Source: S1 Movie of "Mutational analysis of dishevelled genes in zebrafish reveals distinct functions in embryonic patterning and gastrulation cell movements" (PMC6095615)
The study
The authors make zebrafish mutants lacking different combinations of maternal and zygotic Dishevelled proteins, which act in Wnt/ß-catenin and Wnt/planar cell polarity signalling, and examine early patterning and gastrulation cell movements.

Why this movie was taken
It is the wild-type reference for a set of four movies; the others show a trilobite/vangl2 mutant and two dvl2/dvl3a mutant combinations. Lateral cells of a live embryo, mounted in low-melting agarose at 90% epiboly, are filmed by differential interference contrast. There is no fluorescent marker. The notochord side is on the right. Coloured dots and lines are tracks added by the authors for 10 randomly selected cells; colours only tell cells apart. Single panel. The methods state one image every 30 s for 60 min, but this file has 61 frames, so the interval between frames here is uncertain. No clock or scale bar is seen in the two frames checked.

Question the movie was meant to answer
How do lateral cells move in a wild-type embryo at this stage, in what direction and along what kind of path?

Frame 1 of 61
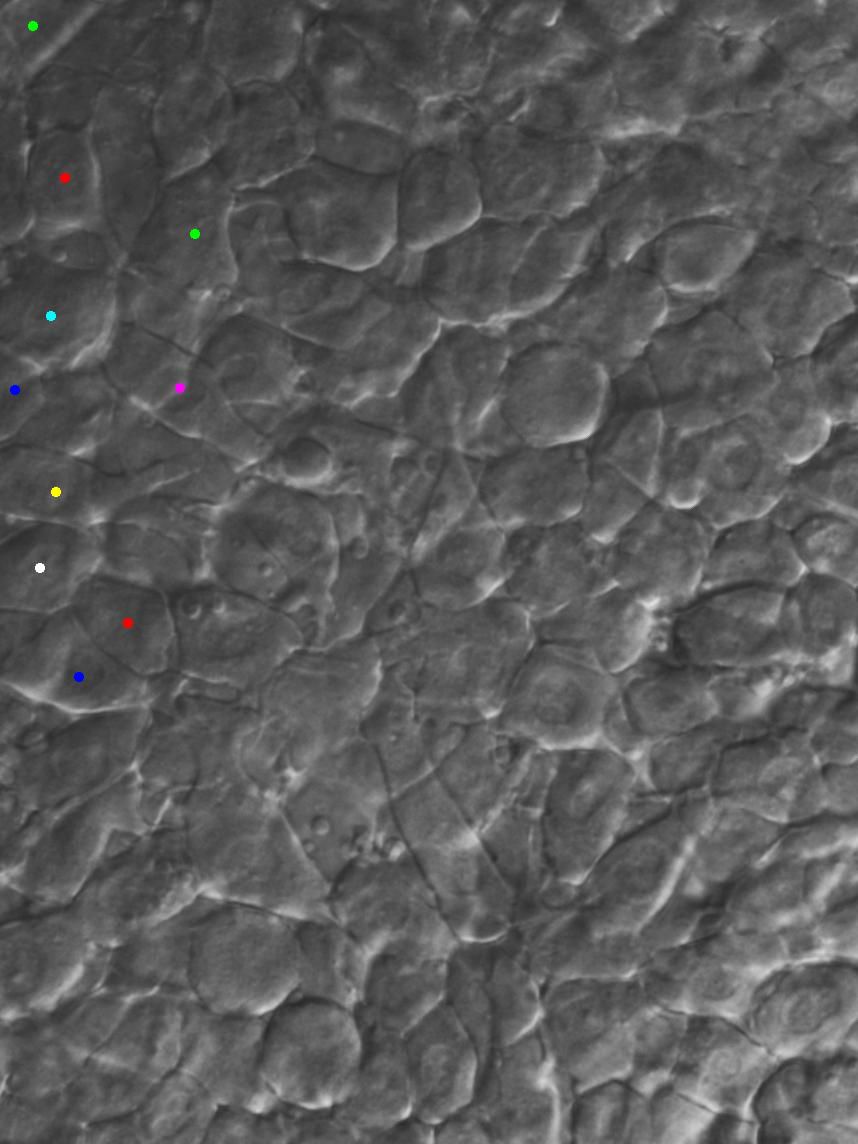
These lateral cells of a wild-type zebrafish gastrula lie to one side of the forming notochord, at a stage when the germ layers have nearly enclosed the yolk. In zebrafish generally, lateral mesoderm cells at this stage converge on the dorsal midline while the body axis lengthens. They crawl on one another and on extracellular matrix, first as loosely associated individuals and later, nearer the midline, as more tightly packed, elongated cells. Wnt/planar cell polarity signalling, through Dishevelled and Vangl2, aligns their long axes and protrusions mediolaterally, making travel efficient. This movie sets the normal path against which the mutants will be judged.

At the start, the population is mixed in shape. Many cells are rounded or polygonal, and others are stretched, including several lying obliquely on the notochord side, so alignment looks partial. Cells press together along shared borders in places, with narrow clefts elsewhere, and nuclei show in some. A few smooth, round cells without a clear nucleus may be preparing to divide. DIC shows one optical plane without identifying the germ layer, so mesodermal identity is probable rather than shown. All ten tracked cells begin far from the notochord, leaving room to reveal dorsal travel, but a single frame shows no movement yet.

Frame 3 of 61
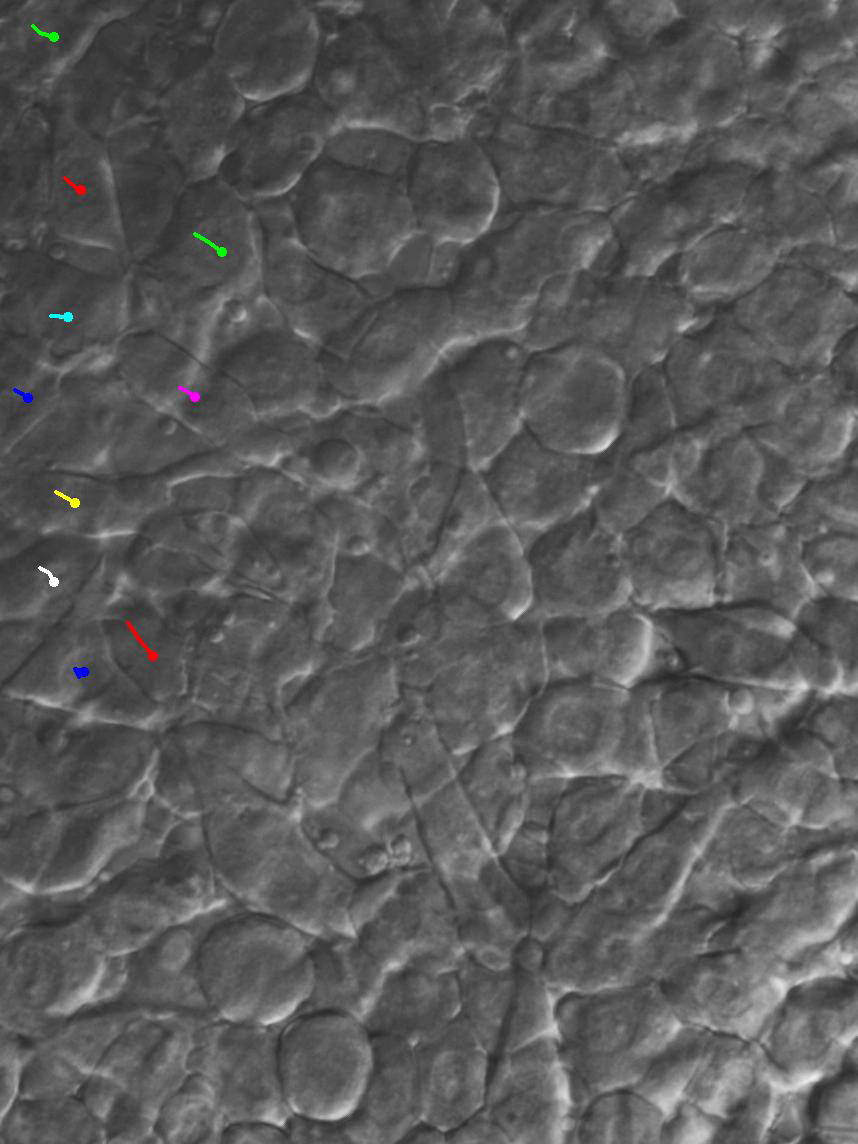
The lateral cells have begun travelling toward the notochord, as expected of dorsal convergence. Nine of the ten tracked cells advance notochordward over two intervals, most with a smaller component along the body axis, so their paths are short, oblique and nearly parallel. Untracked round cells shift similarly, so some of this is shared movement, either tissue flow or embryo drift. Drift cannot be the whole explanation, because one tracked cell makes a large oblique advance while its immediate neighbour jogs back and forth with almost no net gain. The cells are therefore sliding past each other, probably by making and releasing adhesions at different times while biased in a common direction.

Cells nearer the notochord mostly keep their neighbours, and several lie stretched with long, straight shared borders. The large round cells stay round and undivided. Two steps are too few to judge path straightness, and changes in focus limit conclusions about shape.

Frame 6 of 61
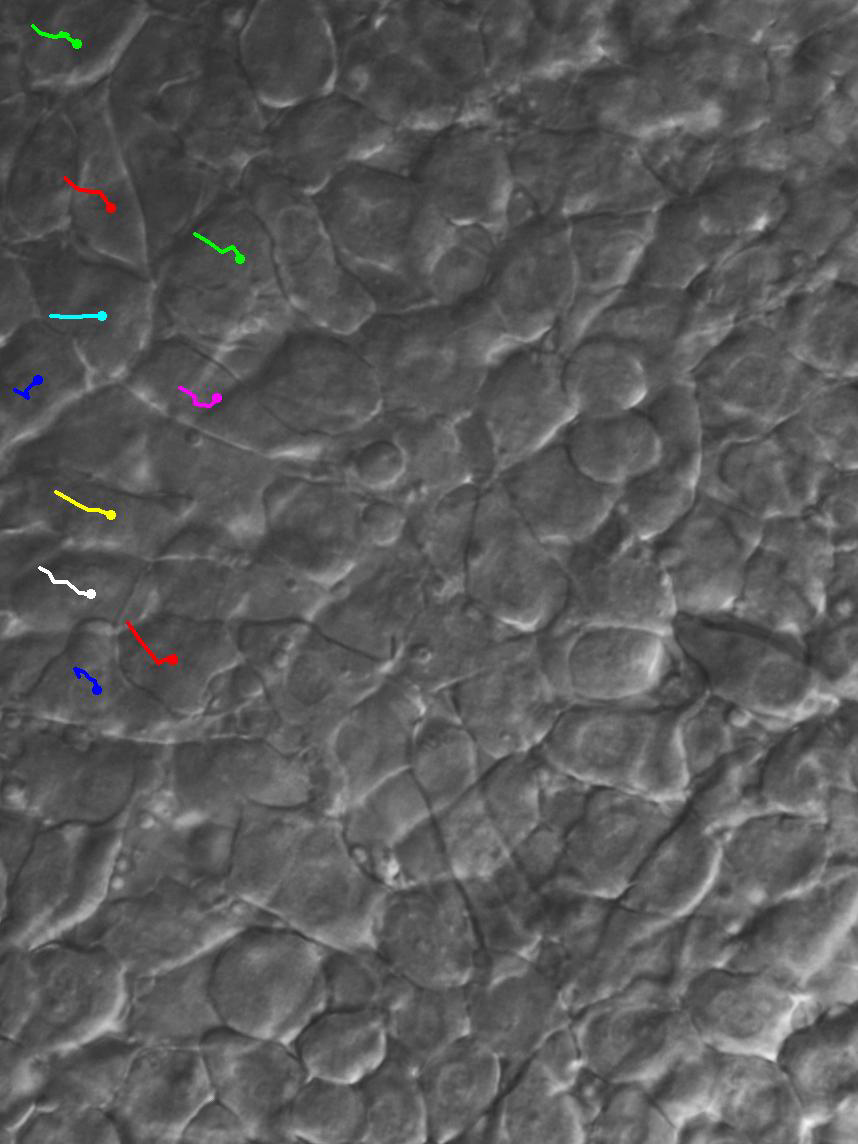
The lateral cells keep converging on the notochord while some of them divide. All ten tracked cells have now moved notochordward. The neighbour that had jogged in place starts to advance obliquely, and the cell that outran it slows and turns more directly toward the notochord. Another cell veers the opposite way along the body axis yet still gains ground. Individual steering is therefore irregular, while the dorsal bias is shared, probably because protrusions and contacts form and release at different times in each cell.

Two large round cells lengthen along the body axis, and each is then replaced by a pair of smaller cells stacked in that direction. This is best read as mitosis, supporting the earlier guess about round cells. In zebrafish dorsal epiblast, Wnt/planar cell polarity signalling orients divisions along the animal-vegetal axis. Two cases in an unidentified layer cannot show that here. Other round cells remain undivided, and cells nearer the notochord largely keep their oblique shared borders.

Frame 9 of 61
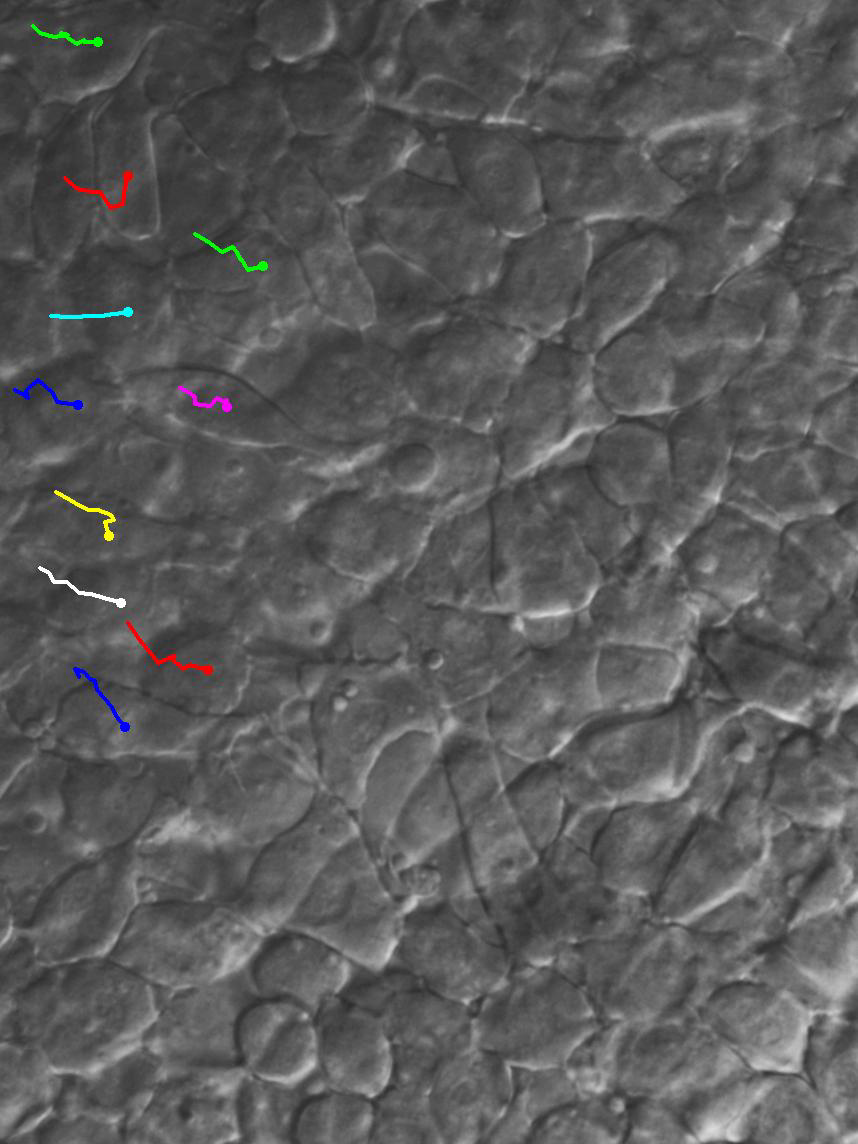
The lateral cells keep moving toward the notochord, but less uniformly. Nine of the ten tracked cells gain ground. One takes an almost straight path. The cell that had veered the other way along the body axis swings back and makes the largest dorsal gain, while the one that began by jogging in place covers as much ground but mostly along the axis. Another turns sharply along the axis in the opposite sense. The tenth stalls, hooks back slightly and shifts along the axis instead. Such pauses fit cells that renew protrusions and release contacts independently under a shared dorsal bias.

Cells nearer the notochord shift by roughly the tracked cells' average, so much of this displacement is common to the sheet, as tissue flow or drift. Individual migration shows best in the differences between neighbours.

A third large round cell, far from the notochord, pinches and separates into two rounded daughters stacked along the body axis, again best read as mitosis. The daughters of the earlier divisions stay close together. Near the notochord, cells seem to be packing tightly: one smooth, rounded cell becomes boxy and the cell beside it stretches obliquely, while an adjacent pair keeps its straight shared border.

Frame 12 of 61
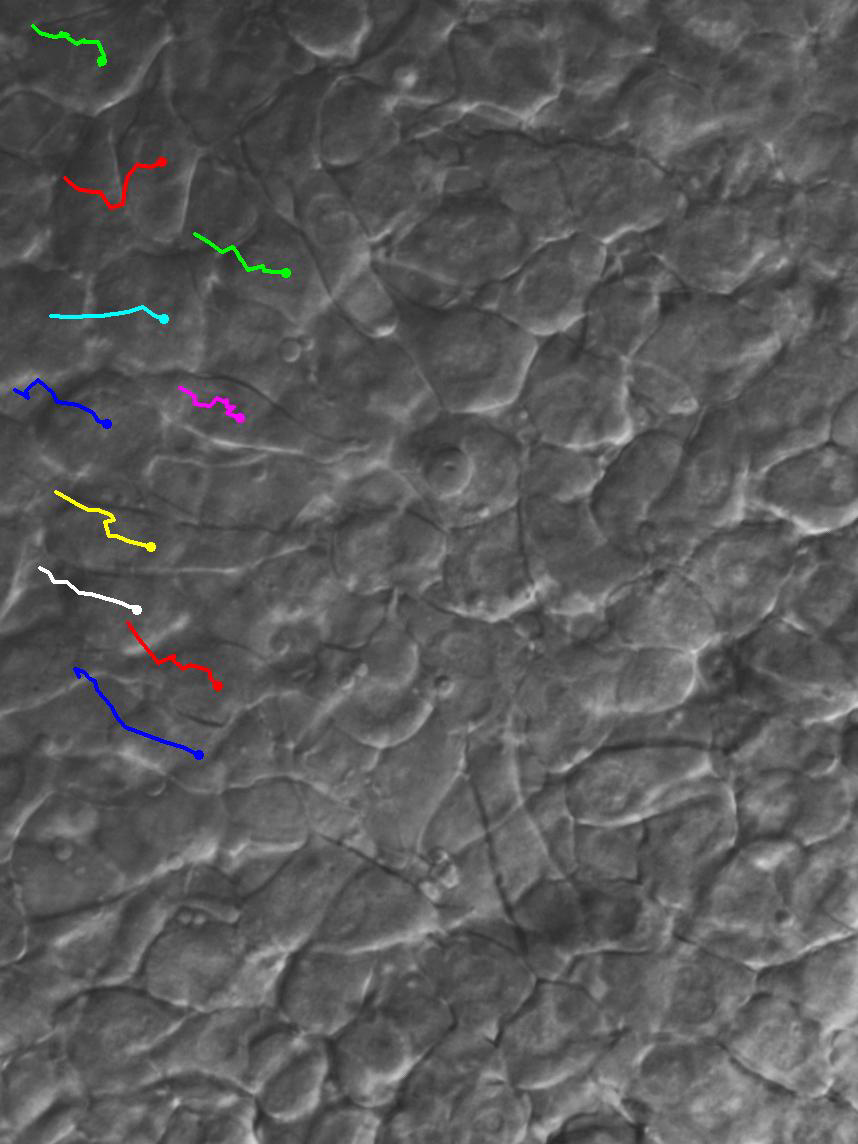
The lateral cells are still converging on the notochord, and pauses and detours look temporary. All ten tracked cells gain ground, though one barely does, turning along the body axis. The cell that had stalled resumes its advance, and the one that had veered sharply along the axis bends back toward the notochord. The former jogger turns dorsally and now travels furthest, fastest at first and then slowing. This fits a persistent dorsal bias that redirects cells after each change in protrusions or contacts, probably with Wnt/planar cell polarity input, though polarity proteins are not visible here.

Near the notochord, one elongated cell seems to swing from oblique toward mediolateral, but a focal change over this interval could alter its apparent outline. The long, straight borders nearby cross other cells' outlines, so some borders I earlier read as shared between neighbours may belong to another layer. They shift notochordward about as far as the average tracked cell, so drift or movement common to several layers still contributes to these paths.

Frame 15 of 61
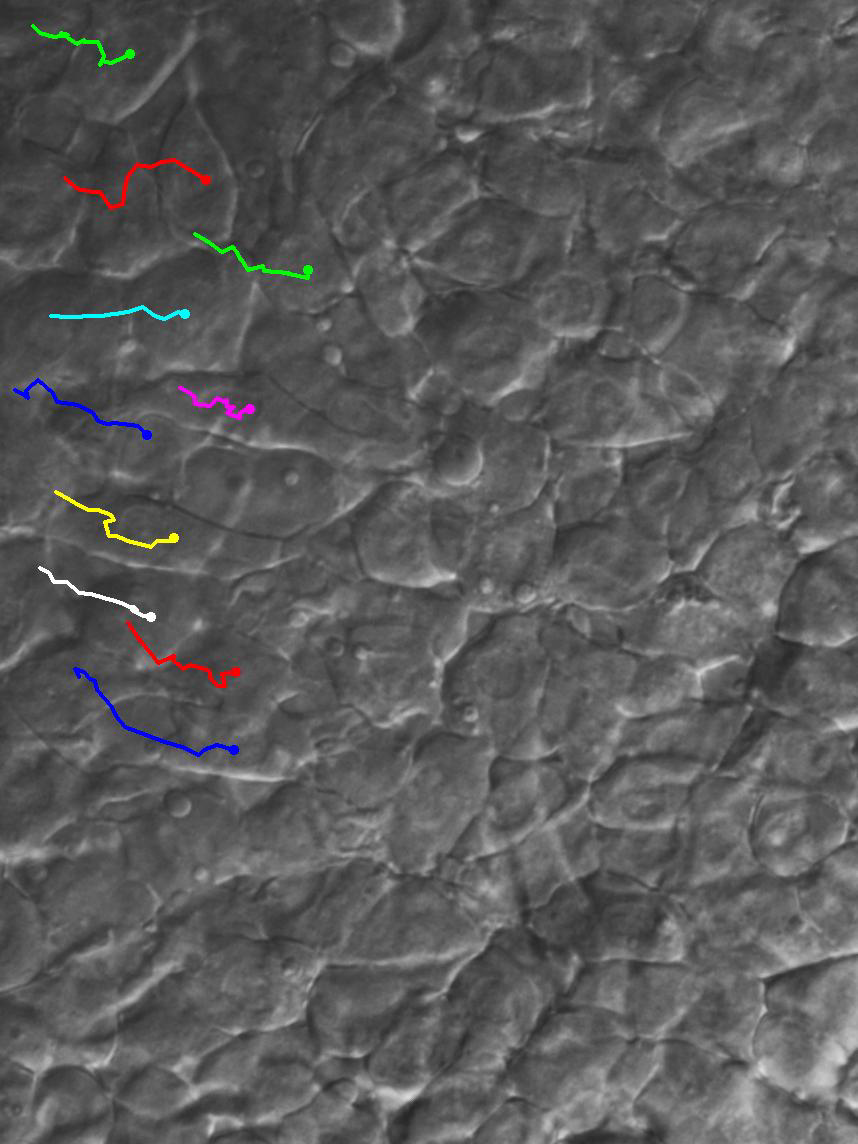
The lateral cells keep converging on the notochord, and all ten tracked cells gain ground again, though unevenly. The two fastest cover about four times the notochordward distance of the slowest, which still jogs in short steps beside neighbours that move past it. Such differences point to cells exchanging contacts and protrusions individually within a shared dorsal bias.

What changes is the axial part of the movement. Most paths had slanted one way along the body axis, but seven cells now drift slightly back the other way, turning at somewhat different steps, and an untracked round structure nearer the notochord shifts similarly. Part of this axial component is therefore probably tissue flow or embryo drift, whereas dorsal travel persists through it.

Several lateral cells now show tapered outlines stretched toward the notochord, consistent with mediolateral polarization. The focal plane also shifts, so this may not be new elongation. The long straight borders fade with that shift, supporting their placement in another layer.

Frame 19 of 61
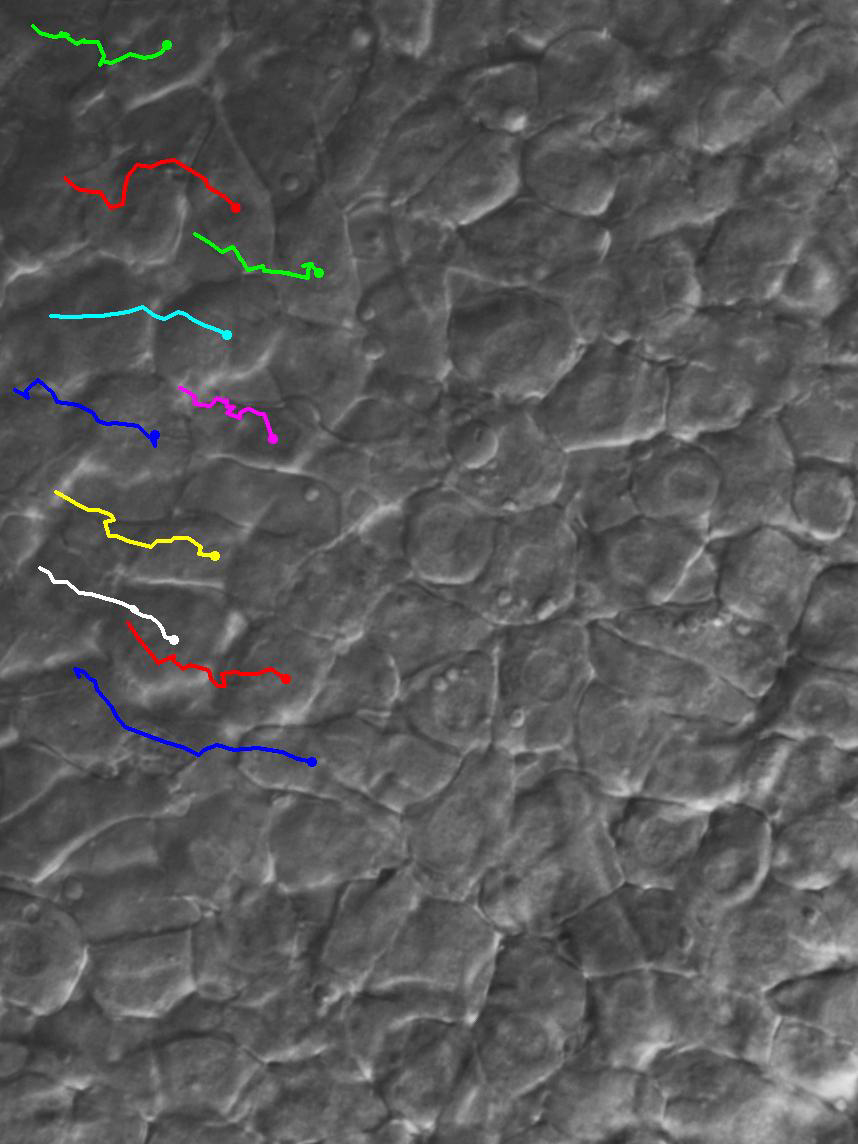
The lateral cells keep converging on the notochord, but at different rates. All ten tracked cells gain ground. The former jogger began behind its neighbour, had drawn level by the last note and now passes it on a nearly straight path. The least advanced in this interval almost stalls, with a small out-and-back excursion along the body axis. One cell overtaking another is strong evidence for movement relative to neighbours, which uniform drift cannot produce; probably these cells renew protrusions and contacts at different times.

The axial component turns again: most cells slant back in their original direction, including the slow zigzagging cell, while one goes the opposite way. Convergence is thus the steadier component. Nearer the notochord, a small round inclusion moves notochordward at least as far as the average tracked cell, while some cell borders barely shift, so background movement is uneven.

Many cells now look polygonal, with clear nuclei and close contacts. The plane has shifted, so this shows neither new packing nor lost elongation, and the earlier tapered outlines are weak evidence of polarization.

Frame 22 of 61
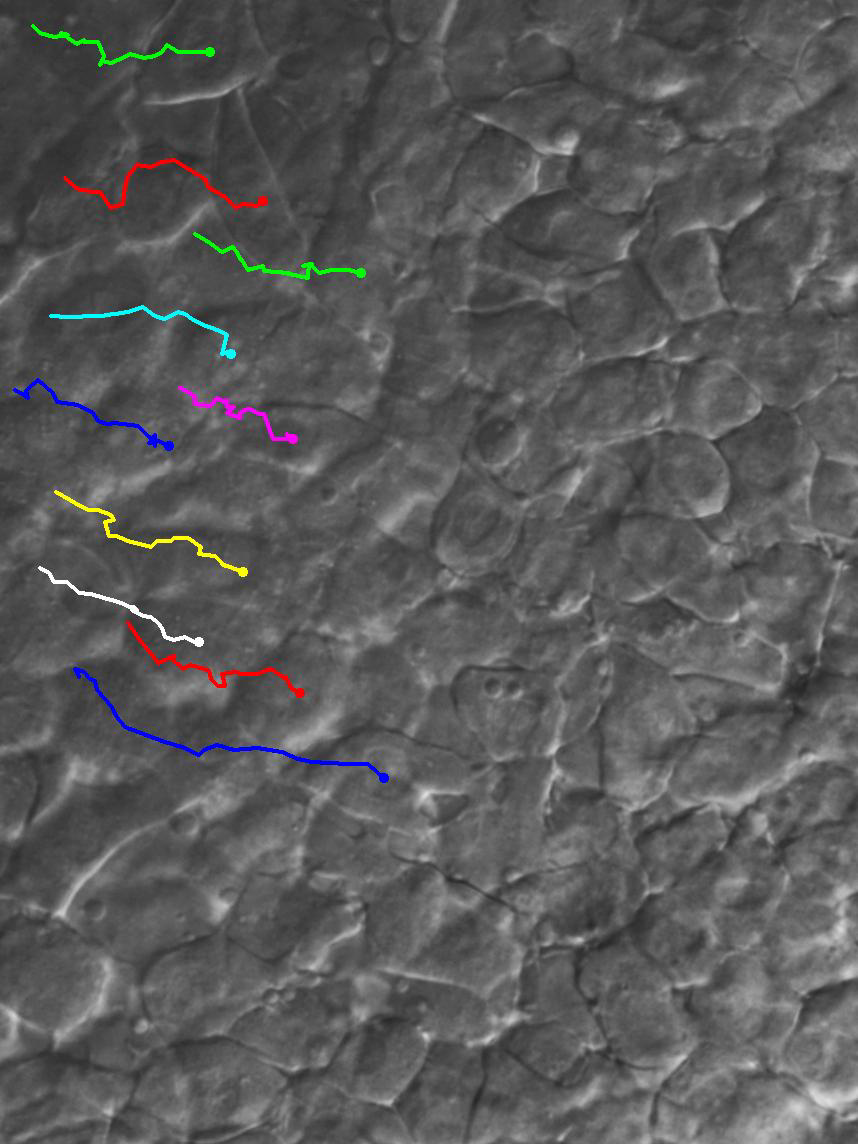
The lateral cells continue converging, and individual speeds diverge further. All ten tracked cells end closer to the notochord, but the one that overtook its neighbour goes more than twice the average distance, fast at first, then slowing and bending along the body axis. A cell with an earlier nearly straight path almost stalls: it slips back slightly while shifting along the axis, then recovers only that loss. The cell that stalled last time resumes a straight advance. Fast and slow phases thus change hands, which fits intermittent protrusion and contact renewal better than fixed fast and slow cell types.

Nearer the notochord, a cell carrying two small inclusions also travels notochordward, further than the average tracked cell, while the overlying long straight borders move about the average. Shared tissue movement or drift therefore still contributes. Cell outlines there look rearranged, but borders vanish and reappear as the focal plane shifts, so intercalation is possible without being demonstrated.

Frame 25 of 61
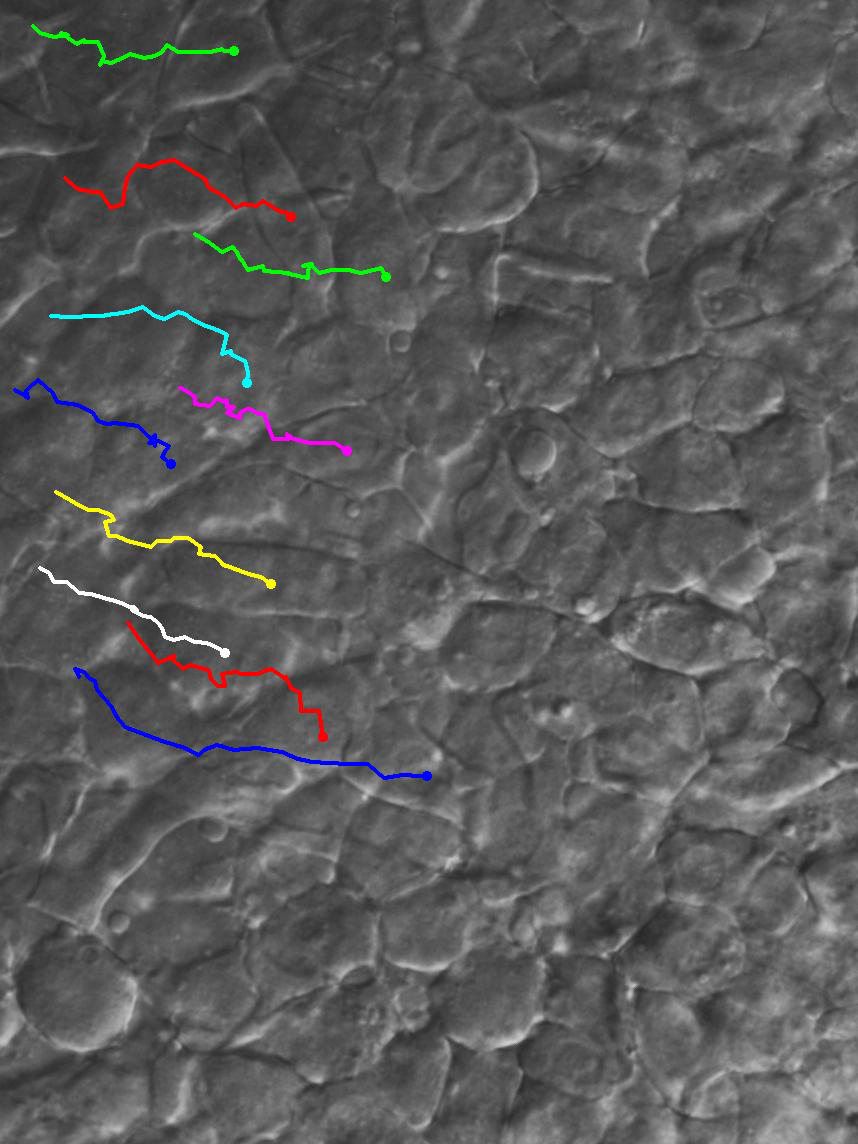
The lateral cells keep converging, and leadership changes again, strengthening the case for intermittent motility over fixed fast and slow cells. The cell that had long zigzagged in short steps now makes the largest advance, about twice the average, fastest midway and then slowing. The former jogger stays quick on a nearly straight path. A neighbour of the new leader slips back while shifting along the body axis, then regains only about that loss. Two other cells turn steeply along the axis but still gain ground. Probably each cell alternates between effective, dorsally directed protrusion and phases of poor traction or contact renewal.

Overlying straight borders move about the average, so shared flow or drift still contributes. Nearer the notochord, a lens-shaped cell lies with its long axis mediolateral in the last two frames, as expected of polarized cells, but a focal shift exposed it, so new elongation is unproven. Farther toward one end of the axis, a polygonal cell becomes smooth and round, possibly before mitosis; no division follows yet.

